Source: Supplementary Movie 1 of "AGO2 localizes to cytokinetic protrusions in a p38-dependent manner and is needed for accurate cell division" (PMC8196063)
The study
The authors use immunofluorescence, live imaging and image analysis in cultured human cells to ask where AGO2, a core protein of the RNA-silencing machinery, is found in cell protrusions, and whether it matters for cell division. They sort the tubes joining paired cells into two types, "open-ended" (tunneling nanotubes) and "close-ended".

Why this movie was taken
It is one of two live recordings of the open-ended type; two others show the close-ended type. Cells were transfected with a plasmid for human AGO2 fused to EGFP; green shows AGO2-GFP, the only channel. The line is not stated for this movie; most imaging in the paper uses NTHY ori 3-1 human thyroid cells. Single-panel confocal time-lapse (63x objective), started 18 h after transfection. The stated interval is 30 s for 45 min, but the file has about 65 frames (about 32 min at 30 s), so the true timing is unsure. No clock or scale bar is visible in the first and last frames.

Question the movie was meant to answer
How does AGO2-GFP in an open-ended tube between two cells behave over time?

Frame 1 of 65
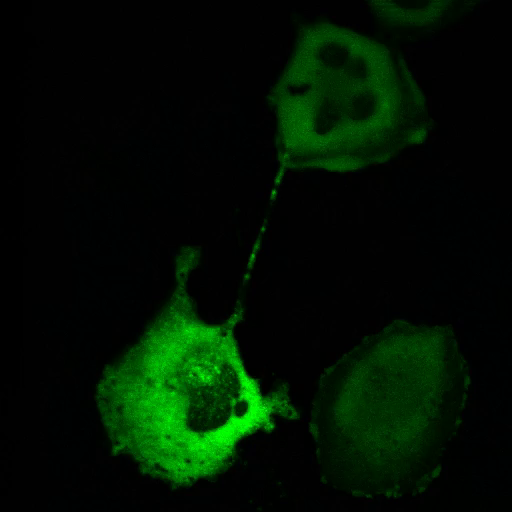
Two cultured human cells are joined by a long, thin, nearly straight tube, and the movie asks what AGO2-GFP does inside it. AGO2 binds small RNAs and uses them to find and silence matching mRNAs, mostly in the cytoplasm. In other cell types, tunneling nanotubes are actin-supported membrane tubes that can carry vesicles, organelles and RNA, so AGO2 here could be travelling cargo or a resident of the tube.

The two cells express unequally, as expected after transient transfection. The lower cell is strongly loaded: AGO2-GFP fills its cytoplasm, is much weaker and speckled in the nucleus, and gathers in bright puncta beside the nucleus, possibly on perinuclear membranes or in RNA granules. The upper cell is dimmer, with rounded areas of low signal that may be vacuoles or nucleoli. A third, faint cell has no visible tube.

The tube rises from a tapered base on the lower cell and meets the edge of the upper one. AGO2-GFP lies along it in separate beads over a weaker background, suggesting clusters or packets, though local swellings of the tube would look similar. One frame cannot show movement, direction or an open end, and because both cells express the protein, its presence in the upper cell does not prove transfer.

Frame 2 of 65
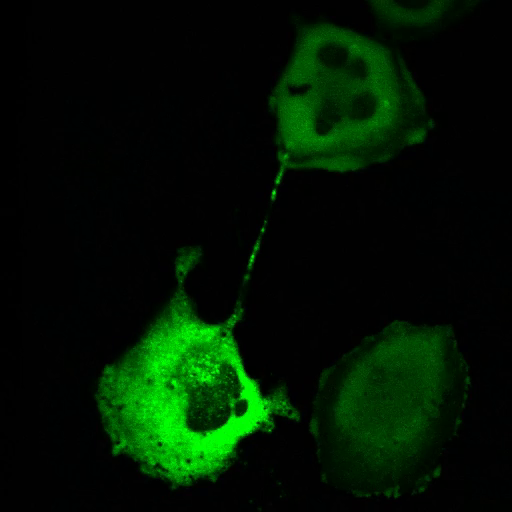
The tube stays intact over this one interval, and most of its AGO2-GFP stays put: the main beads in the middle and near the upper cell keep their positions, with only small changes in brightness and shape between them. If frames are about 30 s apart, these clusters are not being carried quickly along the tube. They may be tethered to its cytoskeleton or membrane, or mark local swellings, though slow or stop-and-go movement remains possible.

The lower cell's cytoplasm and perinuclear puncta look brighter, but new AGO2-GFP could hardly be made and become fluorescent in so short a time, so a small focus shift is the likelier cause. That would also explain the few small puncta now visible in the upper cell, which are not evidence of delivery. The neck of the lower cell's other, unconnected protrusion looks thinner, probably from ordinary edge remodelling.

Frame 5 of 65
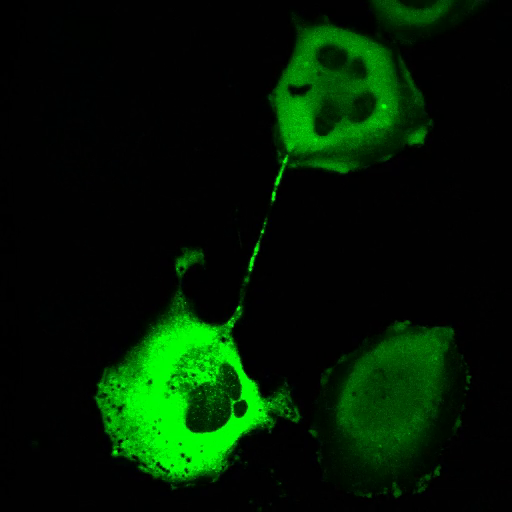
The tube keeps its AGO2-GFP clusters in order, but they have begun to creep together toward the lower cell. Over three intervals, about 90 s if frames are 30 s apart, the step is only about 1–2% of the thin tube, close to the limit of what can be read, so the clusters are still far from fast cargo. Slow sliding and slowly moving swellings are both possible. A bright spot appears where the tube bends into its base on the lower cell and starts down into the base, so it gives no sign of export up the tube.

Both joined cells brighten together while nuclear edges and small dark organelles sharpen, so a continuing focus change explains this better than synthesis or transfer. The sharper view also refines the first picture of the lower cell's perinuclear zone: it is mottled and mostly dimmer than the surrounding cytoplasm, so it is probably crowded with membranes that exclude AGO2-GFP, with the puncta lying between them.

The unconnected protrusion keeps its thin neck while its head curls sideways, suggesting local edge remodelling.

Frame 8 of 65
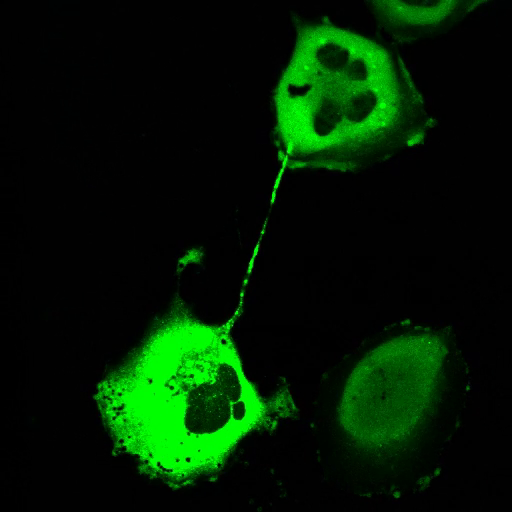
The tube's AGO2-GFP keeps creeping toward the lower cell. The main clusters move only about 1% of the thin tube over these three intervals, but the step has the same direction as before, so it now looks like a slow drift of the tube's contents and not a random wobble. Beads in the lower stretch become distinct, and as they sharpen they too edge toward the base, while the spot at the bend passes further into the base. This argues against AGO2-GFP beads entering the tube from the brighter lower cell; the sharpening itself is probably focus.

The upper end of the tube is now clearer. Its AGO2-GFP line continues past the upper cell's thin margin and meets the thicker cell body as a short bright segment. The flat margins of the upper and faint cells fade while the cell bodies brighten, so the focal plane has probably risen; because the tube stays sharp, much of it probably runs above the substrate, as tunneling nanotubes typically do in culture. Contact with the cell body still does not show an open channel.

The unconnected protrusion's neck almost disappears while its head remains, so focus may explain part of its thinning.

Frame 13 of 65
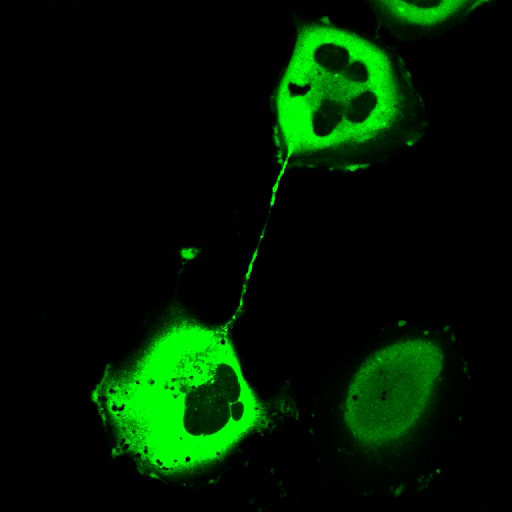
The whole chain of AGO2-GFP beads slides toward the lower cell, and the drift is now easy to follow. Over five intervals the beads near the upper cell advance about 2% of the thin tube, the middle cluster about 3%, and the lower stretch about 4–5%, so the spacing grows toward the lower cell. A bead in the lower stretch can be followed down to the bend, and the spot ahead of it moves through the base. The upper cell stays in place, so the tube is not moving bodily. Actin flowing back to the cell where the tube is rooted, the lower cell reeling in tube, or stretching could each produce this; none is labelled.

The upper cell brightens around the junction, where its cytoplasm now tapers smoothly into the tube. This is not evidence of delivery: the beads move the other way, and the rest of its cell body and the unconnected cell beyond it brighten too, while flat margins fade, as expected if the focal plane is still rising.

Sharper edges suggest that the upper cell's four oval areas are nuclear lobes or several nuclei, rather than the vacuoles or nucleoli proposed at first: they hold faint AGO2-GFP, unlike the blacker notched void, which is probably a vacuole.

The unconnected protrusion's head gradually shrinks to a compact, bright knob on a faint thread, probably by local retraction, though focus may contribute.

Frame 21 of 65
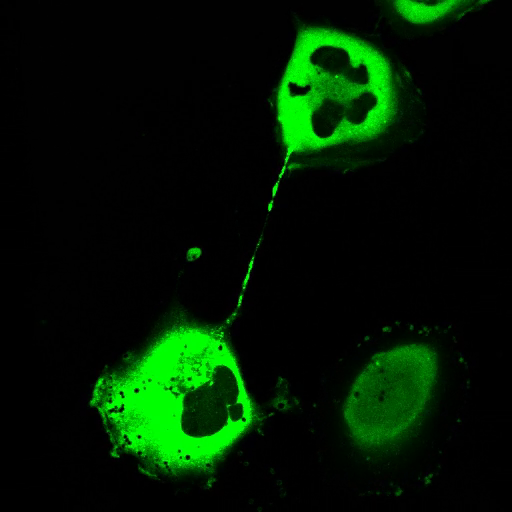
The bead chain now slides toward the lower cell at its fastest so far. In eight intervals, about 4 min at 30 s, the beads near the upper cell advance about 4% of the thin tube, the middle cluster about 5%, and the lower stretch about 8%, with its leading bead entering the base. The two beads near the upper cell, already separate in the first frames before brightening blurred them into one streak, draw apart because the farther one moves faster. Contents near the lower cell moving fastest fits pulling or inward flow from that cell combined with stretching, better than a motor hauling one rigid load. No bead goes the other way, and a nearby dark vacuole stays in the cell body.

The unconnected protrusion's head rounds up into a small oval body with dark hollows, and its thread nearly disappears. Tension-driven rounding or vacuole formation after loss of support could explain this; detachment is unproven because the thread may be out of focus.

The upper cell's AGO2-poor lobes become notched, fitting deformable nuclear lobes or a changing optical section. The lower cell's side lamella narrows toward thin strands as the cell edge draws back, leaving an outer patch around a vacuole.

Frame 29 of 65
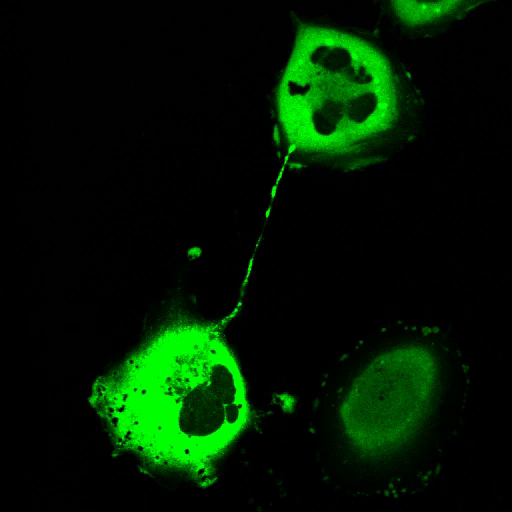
The farther of the two beads near the upper cell keeps sliding toward the lower cell, by about 5% of the thin tube, and the lower stretch moves about as far. The middle cluster now almost pauses, and the bead nearest the upper cell advances only slightly. The beads therefore no longer move as one chain: separate stretches slide and stall on their own, as expected for loads slipping on a moving cytoskeleton or for swellings being redistributed in a tube under tension.

The lower cell's tube base becomes longer, more curved and more evenly filled with grains as the adjacent cell edge draws inward slightly. At least part of this filling comes from the tube, because beads of the lower stretch run down into the base; no grain can be followed up the tube.

The lower cell's side lamella condenses into a bright clump, while a ruffle containing dark vesicles swells at its far edge, probably through actin remodelling. The upper cell dims, its flat margins reappear and its nuclear lobes look more divided, suggesting a lower focal plane. The bright spot at its tube junction is therefore not evidence of delivery.

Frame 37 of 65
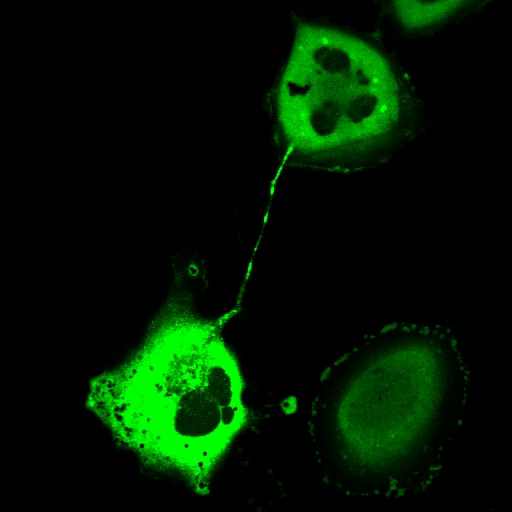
The tube's AGO2-GFP goes on sliding toward the lower cell, apart from the bead nearest the upper cell, which slips back slightly toward the upper cell. The next bead and the middle cluster advance by about 2–3% of the thin tube and the lower stretch by about 5%, bringing beads to the bend at the base. The two ends of the bead chain moving apart rules out drift of the whole tube. No bead crosses from cell to cell.

The curved base straightens into a thick, grainy segment that meets the thin tube at a sharp kink. A second, gentler bend forms at the upper bead. The kink suggests that tension pulls against a local anchor or a stiffness change, though no anchor is visible.

The unconnected knob regains a visible stalk, then moves quickly back toward the lower cell and shrinks to an AGO2-GFP shell around two small dark vacuoles, while a faint veil of cytoplasm extends to meet it. This makes the detachment I considered earlier less likely. The side clump rounds up around its own vacuole.

The upper cell's puncta sharpen far from the junction as its cytoplasm dims, so a lower focal plane explains them better than delivery.

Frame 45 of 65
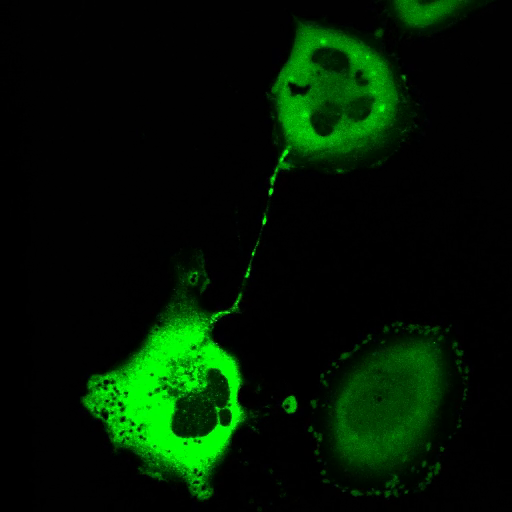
The upper part of the tube stalls while the rest keeps creeping. The bead that had been sliding from the upper cluster now barely moves, and the uppermost swelling draws out into two. Beyond it, a thin bead and the middle cluster still edge toward the lower cell by about 2–3% of the thin tube, and the middle cluster thins. The tube's AGO2-GFP is therefore moving in stretches that start and stop separately, which fits redistribution between swellings or stop-and-go sliding better than one steady conveyor. No bead crosses from cell to cell.

The kink stays almost in place while the lower cell's edge hollows out beneath the tube base, leaving the base more slender and curved. A tiny spur at the kink strengthens the case for a local anchor there, though a branch point is possible. The upper bend first sharpens, with a small spur of its own, then relaxes late in the interval, where the tube now also meets a small tag of the upper cell's margin, suggesting that tension or attachment there changed.

The ring-like knob moves closer to the lower cell as the cytoplasmic veil spreads around it, consistent with reabsorption, although fusion is not visible. The side clump stays put.

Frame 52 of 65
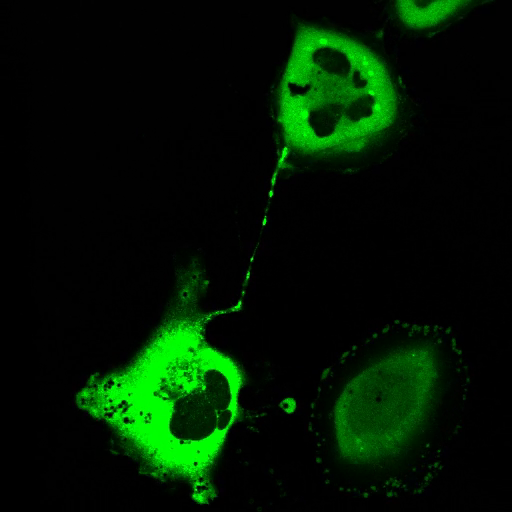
The lower cell's edge keeps pulling away beneath the tube, drawing the curved base into a longer, thinner, straighter segment. The kink sharpens but moves only slightly outward, so it is probably still held by a local anchor or branch while tension straightens the tube on either side. AGO2-GFP remains in beads: those near the upper cell have nearly stopped, while the thin bead and the middle cluster creep on toward the lower cell by about 3% of the thin tube. The stretch between the two groups widens and loses about half its signal, as expected if the tube's contents are being drawn toward the lower cell from a point that no longer moves. No bead crosses from cell to cell.

The returning knob now appears to merge with the cytoplasmic veil. Its AGO2-GFP shell disappears, and its two vacuoles separate as one moves toward the lower cell body. That strengthens the case for reabsorption, although focus may hide some of the shell and membrane fusion itself cannot be seen.

The lower cell's vesicle-rich ruffle narrows toward a tip, gathering its vacuoles. The upper cell and tube junction brighten as flat margins fade, so a rising focal plane explains this better than delivery.

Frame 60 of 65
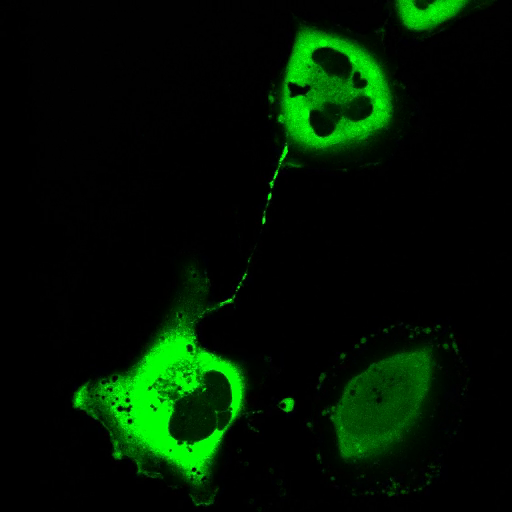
The lower cell's tube seems to be losing its hold at the kink. The bend barely moves at first, then slides back toward the lower cell and opens to a shallower angle, as expected if tension makes a local anchor slip; a faint thread trails from the bend as it leaves. The base thins and fades where it joins the cell, while the edge beside it hollows further. The tube can still be traced, but detachment may be starting, or the base may be leaving focus.

AGO2-GFP remains in beads. The second bead from the upper cell holds its place, while the thin bead beyond it fades by more than half and, with the middle cluster, edges on toward the lower cell. The stretch left between them almost empties, through thinning as the tube is stretched, onward movement of its contents, or a change of focus there. No bead crosses from cell to cell.

In the cytoplasmic veil, the vacuole nearer the lower cell body keeps moving inward as the veil dims, supporting reabsorption. The rounded side clump persists. The vesicle-rich ruffle keeps a narrow tip, but the tip becomes smooth, bright and free of vacuoles, while a thin lamella shows beside it, suggesting that vesicles are held back from an actin-rich edge. The upper cell's fading puncta and flat margins fit a rising focal plane.

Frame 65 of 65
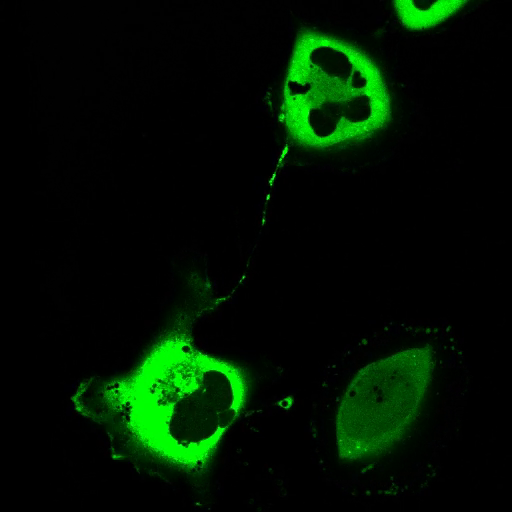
The tube's local anchor near the lower cell has largely given way: the kink slides further back toward that cell and opens into a smoother curve. Tension probably pulled the attachment loose, although the remaining curve suggests some hold, or slack, persists. The base stays faint but traceable to the lower cell beside its thin upward protrusion, so the detachment I considered last time has not visibly happened.

AGO2-GFP fades around the former kink and in the middle of the tube. The beads near the upper cell stay put, while the thin bead, now very faint, makes one more small step toward the lower cell. Over the whole movie the tube's beads have moved almost entirely one way, toward the brighter lower cell: the main ones by about a fifth to a quarter of the thin tube, and those of the lower stretch as far as its base. No bead travels from one cell to the other. This does not exclude diffusion of dispersed protein, nor show whether the tube is open.

The vesicle-rich ruffle thins into a lamella with a bright, irregular rim as its vacuoles gather nearer the cell body, suggesting that peripheral actin is separating from the vesicle-bearing cytoplasm. The side clump shrinks around its vacuole and points along a faint thread toward the lower cell, perhaps a tether under tension. Fading flat margins suggest that focus contributes to these losses.

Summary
Two AGO2-GFP-expressing cells stay joined by a thin tube that holds the protein in beads, and the beads creep one way, toward the lower, brighter cell. Times assume 30 s per frame, which is uncertain. At 0–6 min (frames 1–13) the creep is slow but already visible in every stretch. It is fastest at about 6–10 min (frames 13–21), when the lower stretch moves faster than the upper and its leading bead enters the tube's base. From about 10 min the stretches start and stop separately; the beads near the upper cell have almost stopped by 22 min (frame 45), while those beyond keep creeping. Meanwhile the lower cell's edge retracts, stretching the tube's base and bending it at a kink, probably a local anchor. From about 25 to 32 min (frames 52–65) the kink slides back and opens into a curve, probably because tension pulled the anchor loose, and the middle stretch nearly empties of AGO2-GFP. The tube remains traceable. The lower cell also remodels its other protrusions, apparently reabsorbing one knob. Overall brightness changes in the cells mostly fit focus shifts.

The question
The movie answers this partly. AGO2-GFP stays in the tube throughout, mostly in long-lived beads that slide slowly toward the lower cell. The main beads cover about a fifth to a quarter of the thin tube in 65 frames, and those of the lower stretch run into the base (frames 6–41); debris on the substrate and the upper cell hardly move, so this is motion along the tube. No fast bead and no crossing from cell to cell is seen, although a close-ended bridge in the same paper does show fast puncta. The direction argues against export of beads from the brighter cell. Late emptying of the middle stretch (frames 52–65) could reflect onward movement, thinning or focus. The movie does not show transfer: both cells already express AGO2-GFP, dispersed protein could diffuse unseen, and focus drifts. It also cannot show that the tube is open, or separate AGO2 clusters from cytoplasm-filled swellings. In Drosophila cells, Ago2 was seen as dots inside nanotube-like structures and was proposed to pass between cells (PMC4891776).

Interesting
1. The beads move one way, and the lower stretch moves fastest, while the tube comes under strain. Actin retrograde flow carries bound particles toward the cell body along filopodia and retraction fibres in HeLa cells, at roughly 2 µm/min (PMC2518865), so flow into the lower cell is one candidate; without a scale bar the speeds cannot be compared. The lower cell reeling in or stretching the tube is another, and modelling shows that uneven membranes can bead a nanotube (PMC7018976). Confidence in the movement and its direction is high, in its cause low. Co-imaging a membrane dye, free mCherry and actin, with photobleaching of beads and blebbistatin, would separate these.

2. Both joined cells have unusual nuclei: the upper has four AGO2-poor lobes, and the lower a bilobed nucleus beside a small compartment with similarly faint signal, perhaps a micronucleus (frames 8, 65). Earlier faulty division, stress or AGO2 overexpression could explain this. Confidence is moderate in the shapes, low in the cause. DNA and lamin staining, with GFP-only and untransfected controls, would test it.

3. The lower cell's two protrusions meet different fates: one knob regains a stalk to the cell (frame 30) and seems to be reabsorbed, while the side clump, with only a faint thread (frames 55–65), persists as a vacuolated shell. The width of the surviving connection might decide this. Confidence is low to moderate; z-stacks with a membrane marker, and laser cutting of the tether, would test it.

